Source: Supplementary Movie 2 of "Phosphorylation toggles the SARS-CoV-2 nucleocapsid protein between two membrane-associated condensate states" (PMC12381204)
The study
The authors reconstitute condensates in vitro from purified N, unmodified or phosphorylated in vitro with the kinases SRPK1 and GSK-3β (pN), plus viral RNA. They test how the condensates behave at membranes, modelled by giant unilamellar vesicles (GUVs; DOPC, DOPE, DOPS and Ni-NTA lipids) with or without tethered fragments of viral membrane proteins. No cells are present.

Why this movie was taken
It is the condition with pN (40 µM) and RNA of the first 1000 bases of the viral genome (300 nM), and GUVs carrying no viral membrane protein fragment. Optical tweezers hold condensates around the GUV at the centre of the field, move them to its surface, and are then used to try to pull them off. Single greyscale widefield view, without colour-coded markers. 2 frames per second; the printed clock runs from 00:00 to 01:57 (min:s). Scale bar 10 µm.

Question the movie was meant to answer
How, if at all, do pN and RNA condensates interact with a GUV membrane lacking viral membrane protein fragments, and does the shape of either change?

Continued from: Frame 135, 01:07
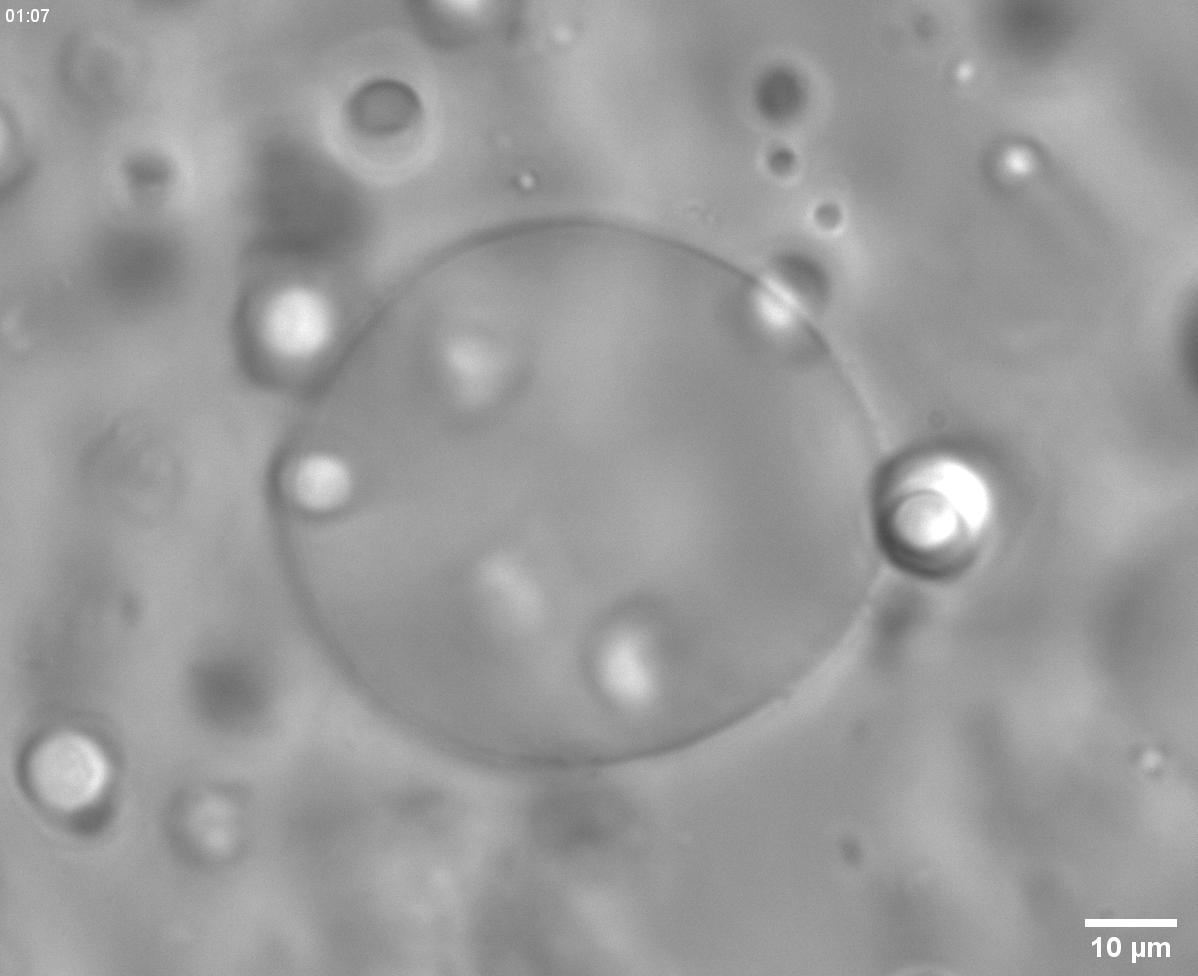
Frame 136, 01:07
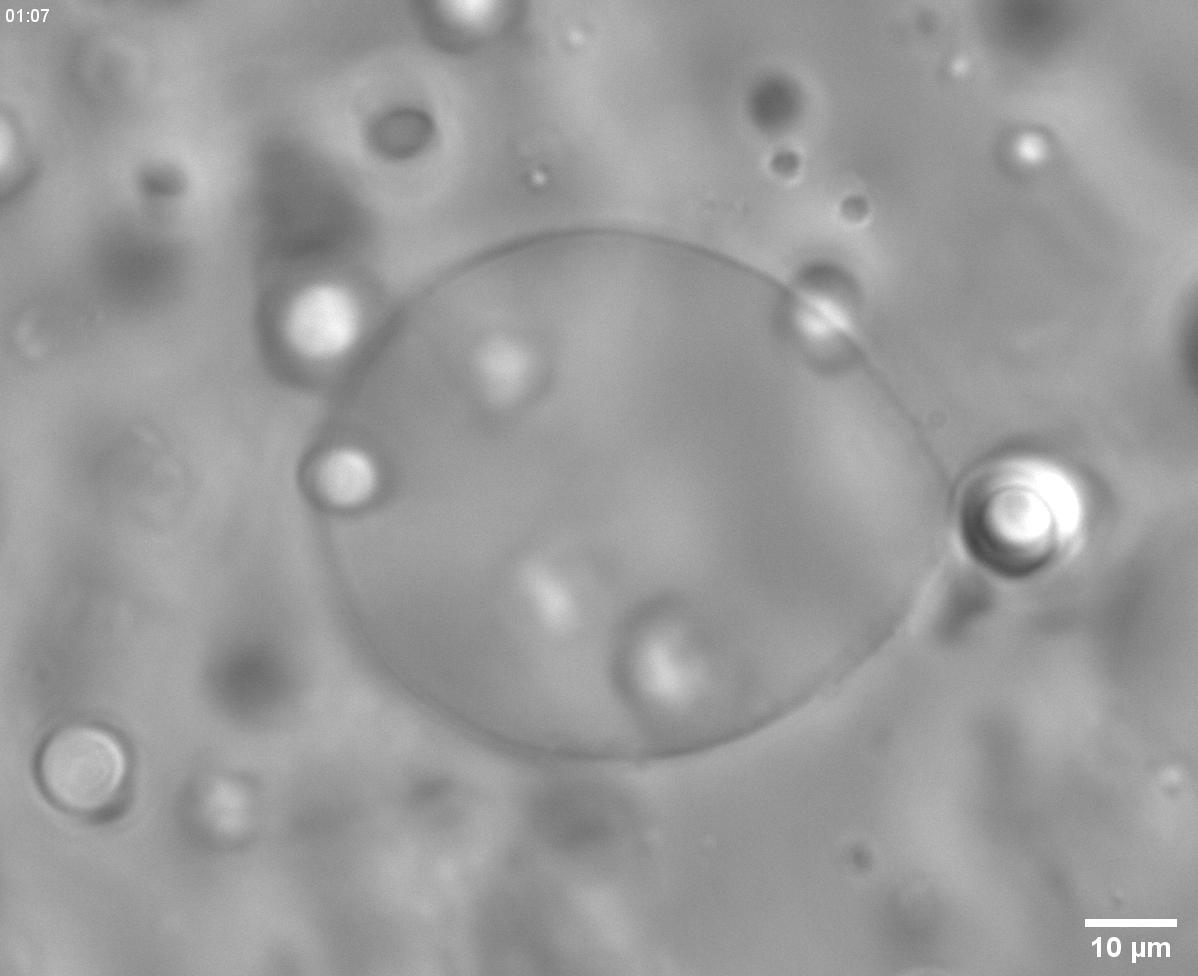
The bilayer is stretched further by the retreating pN/RNA condensate, and the load now concentrates at the contact, strengthening the case for weak adhesion. Within about half a second the droplet moves outward by roughly 9 µm and the near pole follows by about 8 µm, while the far side moves only about 4 µm. The GUV reaches about 69 by 58 µm. If its unseen depth shrinks like its width, its volume stays roughly constant, so thermal ripples or other spare membrane area probably supply the extension.

The near side sharpens into a blunt cone with straightened flanks, as a localized pull would produce. Untrapped condensates move only about 1 to 4 µm the same way, but suction is strongest just behind the droplet, so flow alone remains possible. The apparent contact narrows from about 14 to 7 µm as overlap is lost, perhaps the start of peeling. The droplet stays compact, without spreading or a thin tether, and a clear gap has not opened.

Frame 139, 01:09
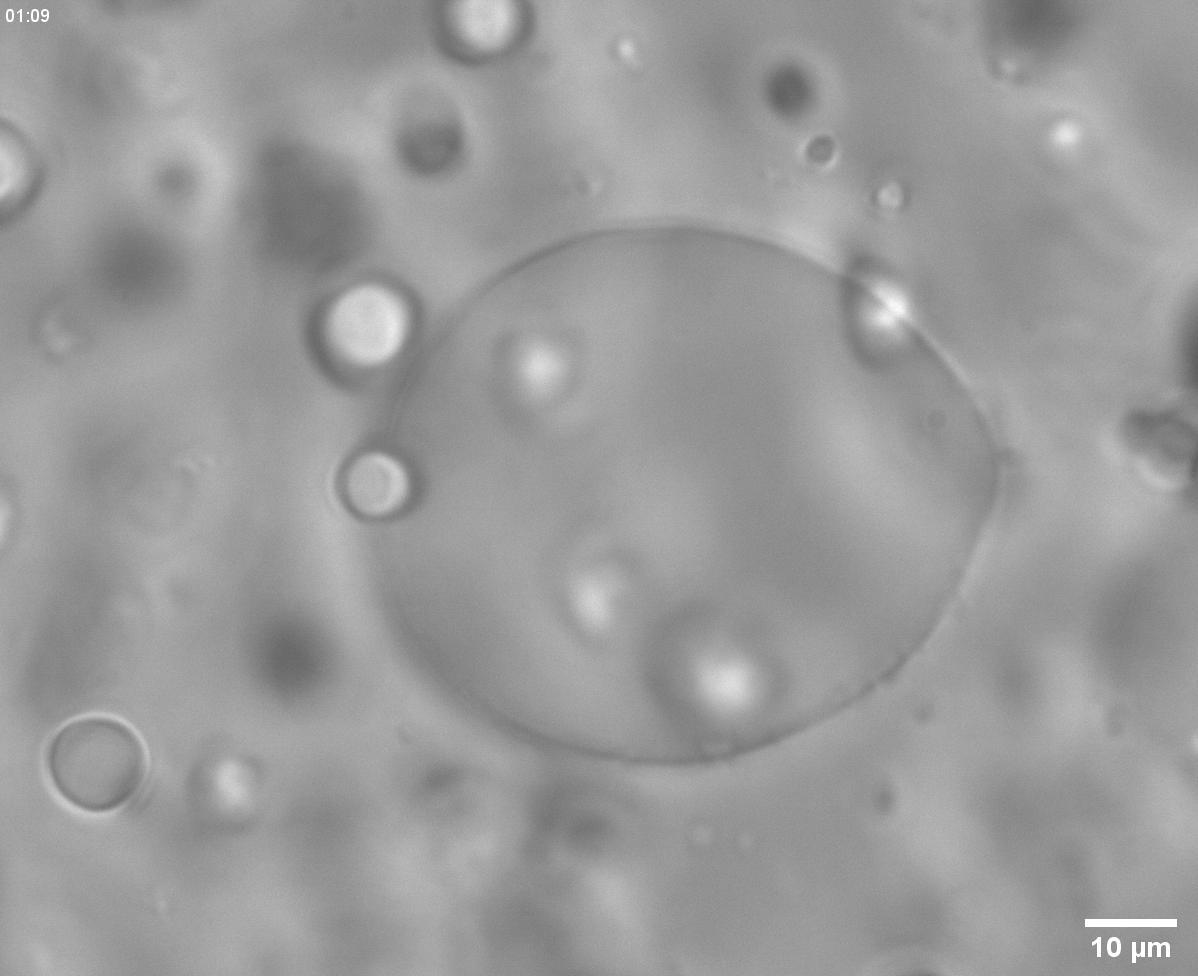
The bare bilayer releases the pN/RNA condensate again, even after this strongest stretch, so any adhesion still gives way to the trap. The condensate is about 7 µm clear by 01:08, then about 11 µm, and leaves view by 01:09. It stays compact while in view. The GUV's near pole nevertheless keeps moving outward by about 5 µm and remains conical after the two separate, before blunting by 01:09.

The space between them is not empty. A dark, defocused body that had sat beneath the contact trails the droplet, and at 01:08 it lies between droplet and cone tip with a ragged tail pointing to the tip. It is probably another condensate swept along in the wake, and nearby untrapped condensates shift 4 to 6 µm the same way, so suction can explain the cone. Sticky material or a membrane tether joining the tip to this body could also pull it, and these frames do not separate the two. The vesicle remains elongated, about 68 by 58 µm, so recovery has begun only at the tip.

A small faint smudge is left against the blunting tip, perhaps residue or a droplet that lagged behind.

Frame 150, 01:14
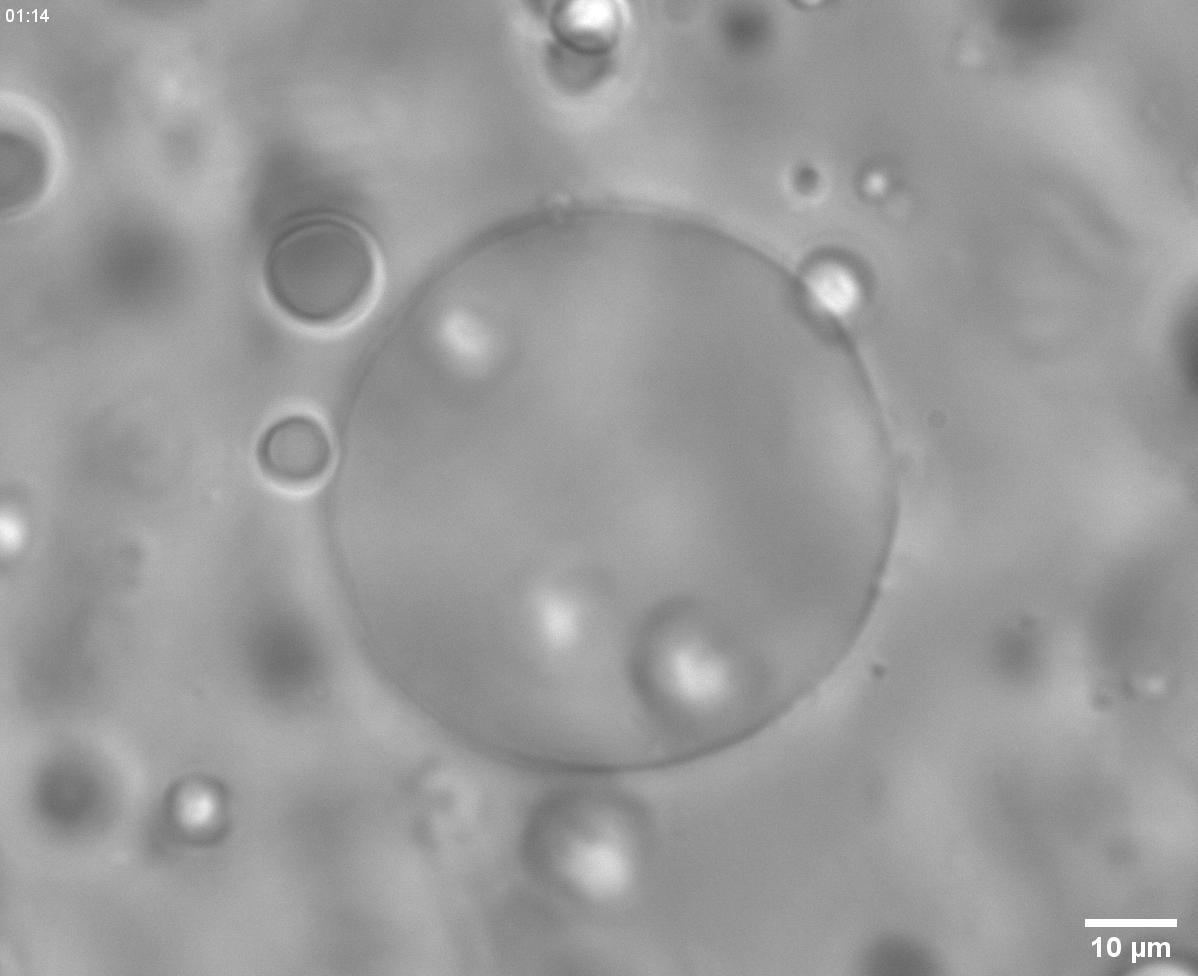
The stretched bilayer rounds up with no trapped pN/RNA condensate near it, so the elongation was reversible and nothing is still pulling on the tip. The near pole retracts about 6 µm within roughly a second while the far pole barely moves. This takes the GUV from about 69 by 59 µm to 63 by 61 µm by 01:10, and it is nearly circular by 01:11. Relaxation this slow for a watery medium probably means very low membrane tension working against viscous drag, as expected of a vesicle with spare area. The whole GUV then drifts about 4 µm back, away from the former pull.

The faint smudge at the former tip travels back with the retracting rim and fades by 01:14. That is what a little condensate left on the membrane, or a collapsed tether, would do, but a defocused droplet carried by the same flow is equally possible.

Two untrapped condensates on the far side pass through focus and end beside the rim. The smaller slips outward from overlapping it, and both stay round, again consistent with sinking without wetting.

By 01:14 a condensate with a companion has appeared above the GUV, perhaps the next to be trapped.

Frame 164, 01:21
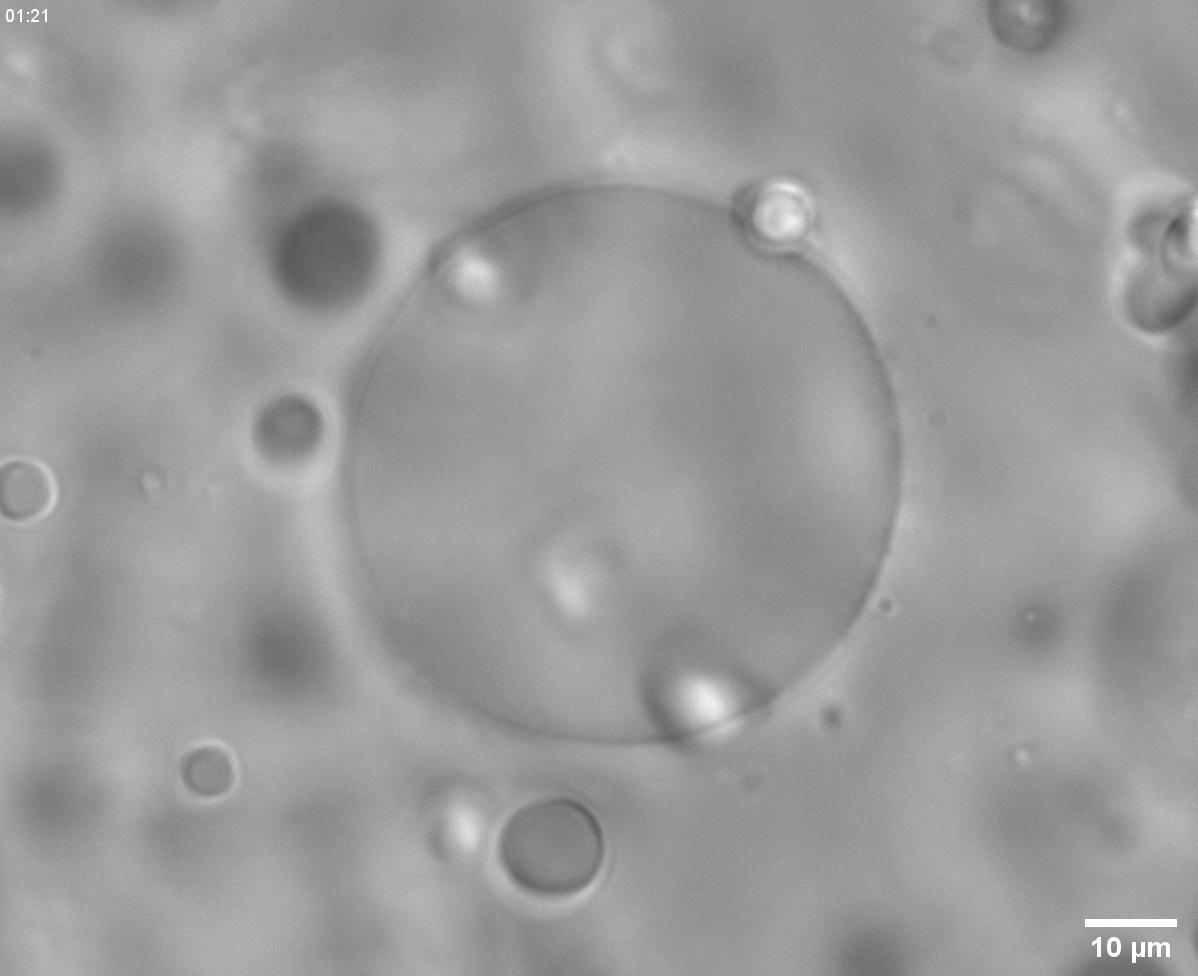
The bare bilayer releases a smaller pN/RNA condensate, about 8 µm across, although it had sat beside the rim for several seconds. It abuts the membrane until about 01:19, when the near side of the GUV tapers toward it and the vesicle lengthens along the pull to about 64 by 59 µm. By 01:20 what is almost certainly the same droplet is round and about 14 µm clear, with no visible tether, and by 01:21 it is back, overlapping the rim by about 3 µm. So longer contact does not build adhesion that resists the trap, at least over seconds. The GUV follows the withdrawal by 3 to 4 µm and rounds up within about a second. Far-side condensates shift only about 1 µm, so the stretch could reflect brief sticking, though suction behind the droplet would do the same and flow weakens with distance.

The larger condensate below does not follow the vesicle as a gap of about 7 µm opens, and it sharpens into a smooth circle, so no stable binding holds it. The cluster seen above the GUV at 01:14 was not the next one tested: it passes more than 10 µm away and stops at the right edge, still lobed.

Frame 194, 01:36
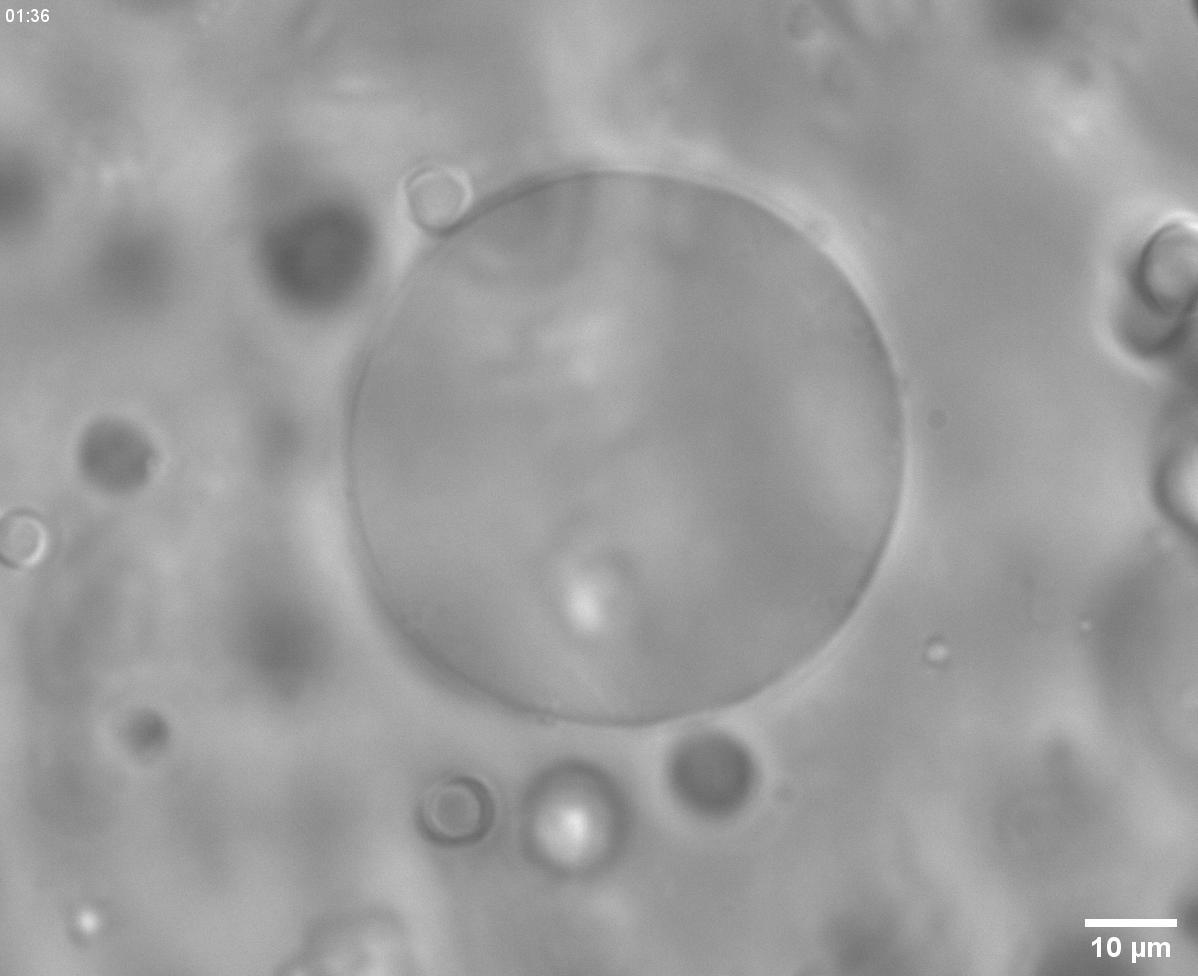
The bare bilayer releases the trapped pN/RNA condensate four more times, so repeated contact still builds no lasting adhesion. The droplet is off the rim at 01:23, 01:26, 01:30 and 01:34, and is pressed back between these. Each time it is clear it stays round, up to about 13 µm away, with no visible tether or residue. By 01:36 it has left view and the vesicle is round.

At each withdrawal the near side tapers toward the droplet, and the GUV lengthens to about 64 by 59 µm from a resting 61 by 60, then relaxes within about a second. The taper is often drawn out while the droplet still abuts the membrane, so the response is reproducible. Weak sticking or suction as fluid is drawn into the closing contact could cause it; its recurrence without any bridge shows that neither holds against the trap.

Two untrapped condensates offer a gentler test without optical pulling. Both slip outward across the rim over about 10 s, and the lower one passes from bright to sharp to dark, as expected of droplets sinking around the vesicle's curve. The lower one ends 1 to 2 µm off the membrane. The upper-left one still touches it, with a slightly pointed contact side, so weak adhesion there is possible, but the membrane keeps its curve and neither droplet visibly spreads.

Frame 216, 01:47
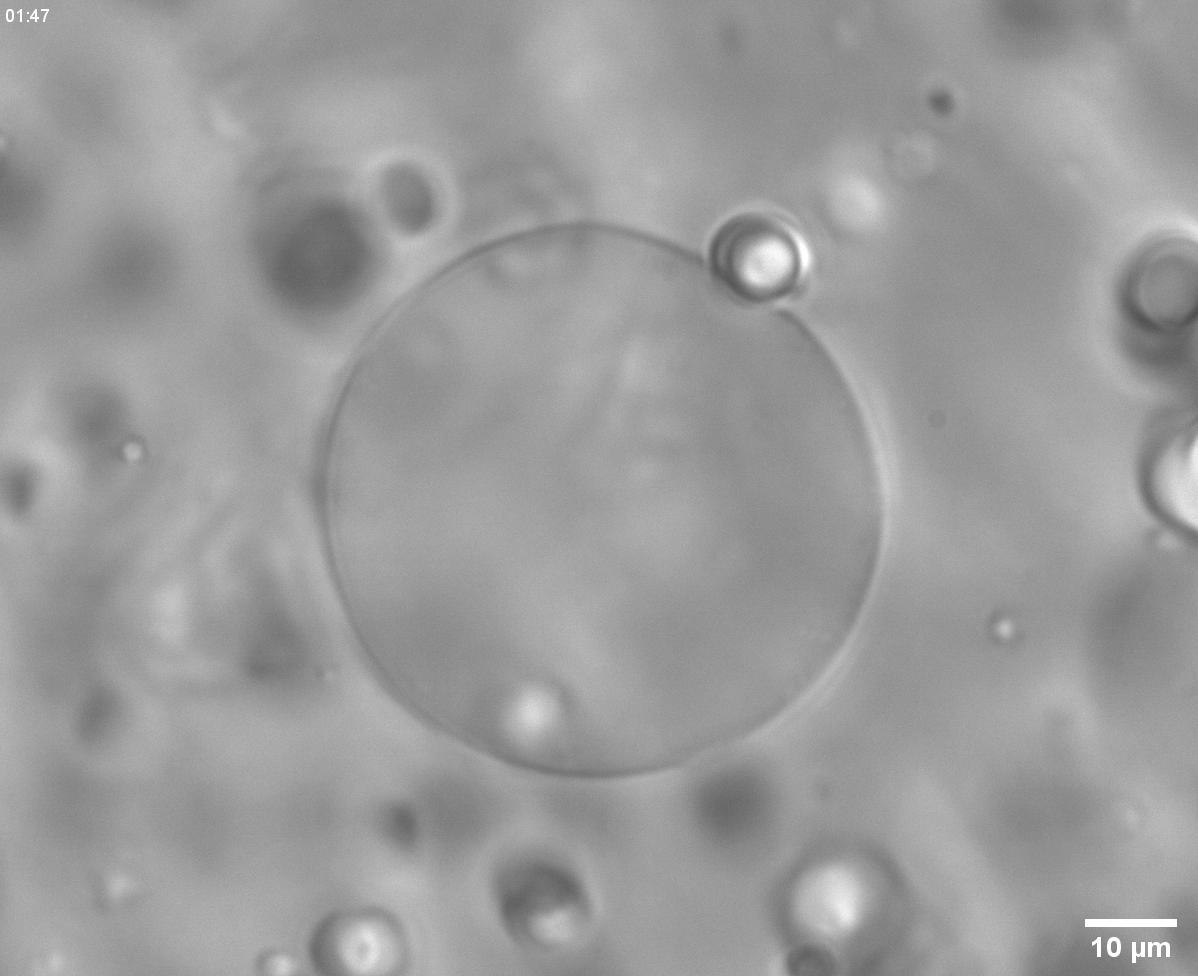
The bare bilayer releases one more trapped pN/RNA condensate, about 10 µm across, so the lack of lasting adhesion recurs with a new droplet. The droplet comes in from outside at 01:42, overlaps the rim by about 3 µm at 01:44, and stands 5 to 6 µm clear and round at 01:45, with no visible tether. By 01:47 it is pressed back, and the rim bends about 2 µm inward where it meets the droplet's sides. The GUV slides 2 to 3 µm with the first push, returns, then slides about 3 µm with the second, staying nearly circular, so this again looks like a shallow load-driven dent.

The untrapped condensate at the upper left, which touched the rim until about 01:42, stays behind as the vesicle moves away, opening a gap of about 5 µm. This weakens the hint of adhesion from its pointed side at 01:36. Another condensate slips about 7 µm outward across the vesicle, probably sinking over its upper surface without sticking.

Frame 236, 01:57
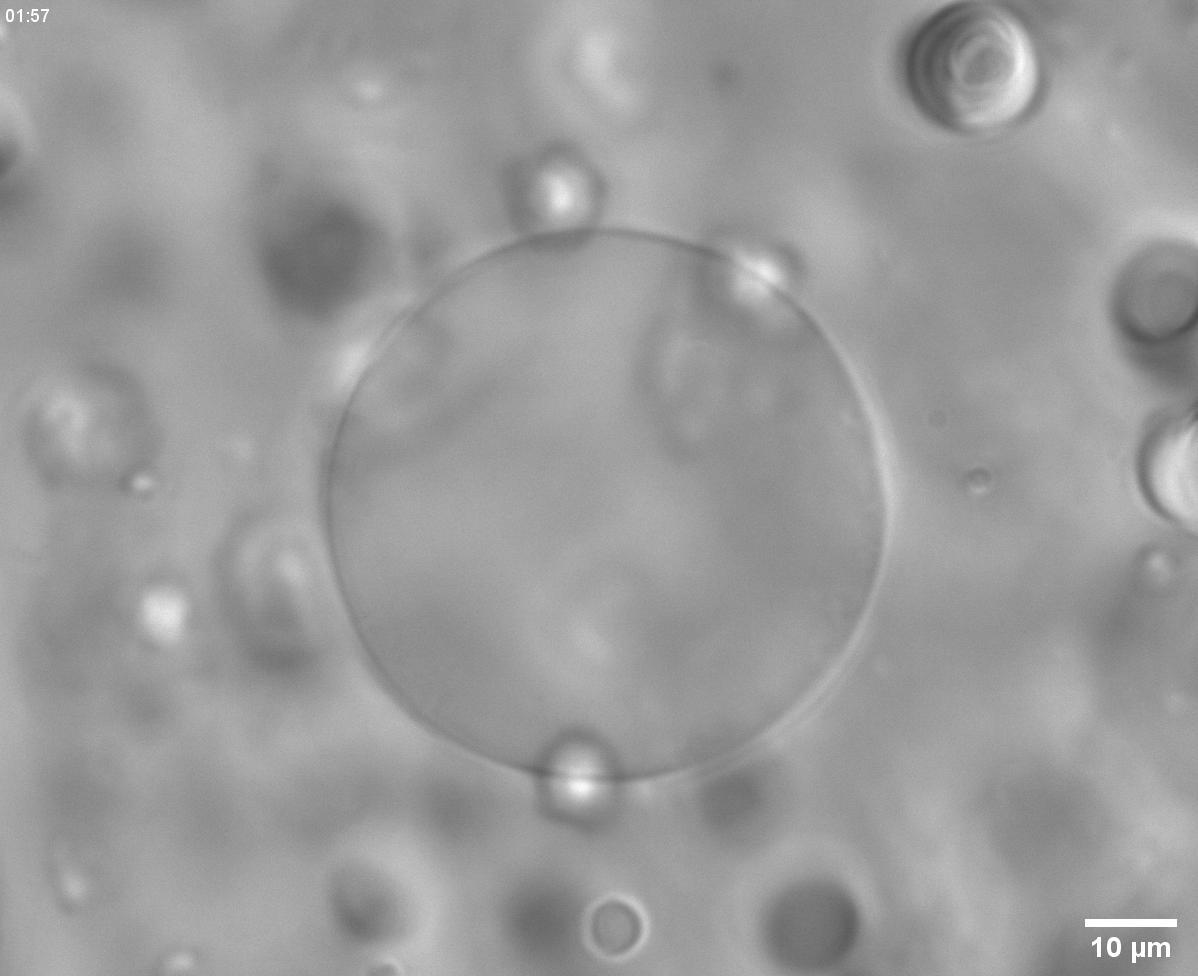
The bare bilayer lets the last trapped pN/RNA condensate go, so no stable adhesion has formed by the end. The press deepens at 01:48, sliding the GUV a further 2 to 3 µm. At 01:49 the droplet still abuts the rim as the dent flattens. By 01:51 it is about 23 µm clear, and no tether is visible. The GUV follows the withdrawal by about 5 µm, mostly before the gap opens, then drifts back, staying nearly circular throughout. The trapped body then grows from about 10 to 14 µm across and gains internal rings, probably as more droplets are caught, though fusion is not resolved.

Three untrapped condensates now lie at or across the rim. The lower one has slipped outward about 9 µm, and the membrane runs through its image without bending, as expected of droplets sinking over the vesicle. One sharpens near the last contact site from 01:51, so residue is possible but less likely.

Overall, these lipids alone did not support visible wetting or lasting deformation. Brief weak sticking remains possible; whether viral membrane protein fragments change this needs the companion condition.

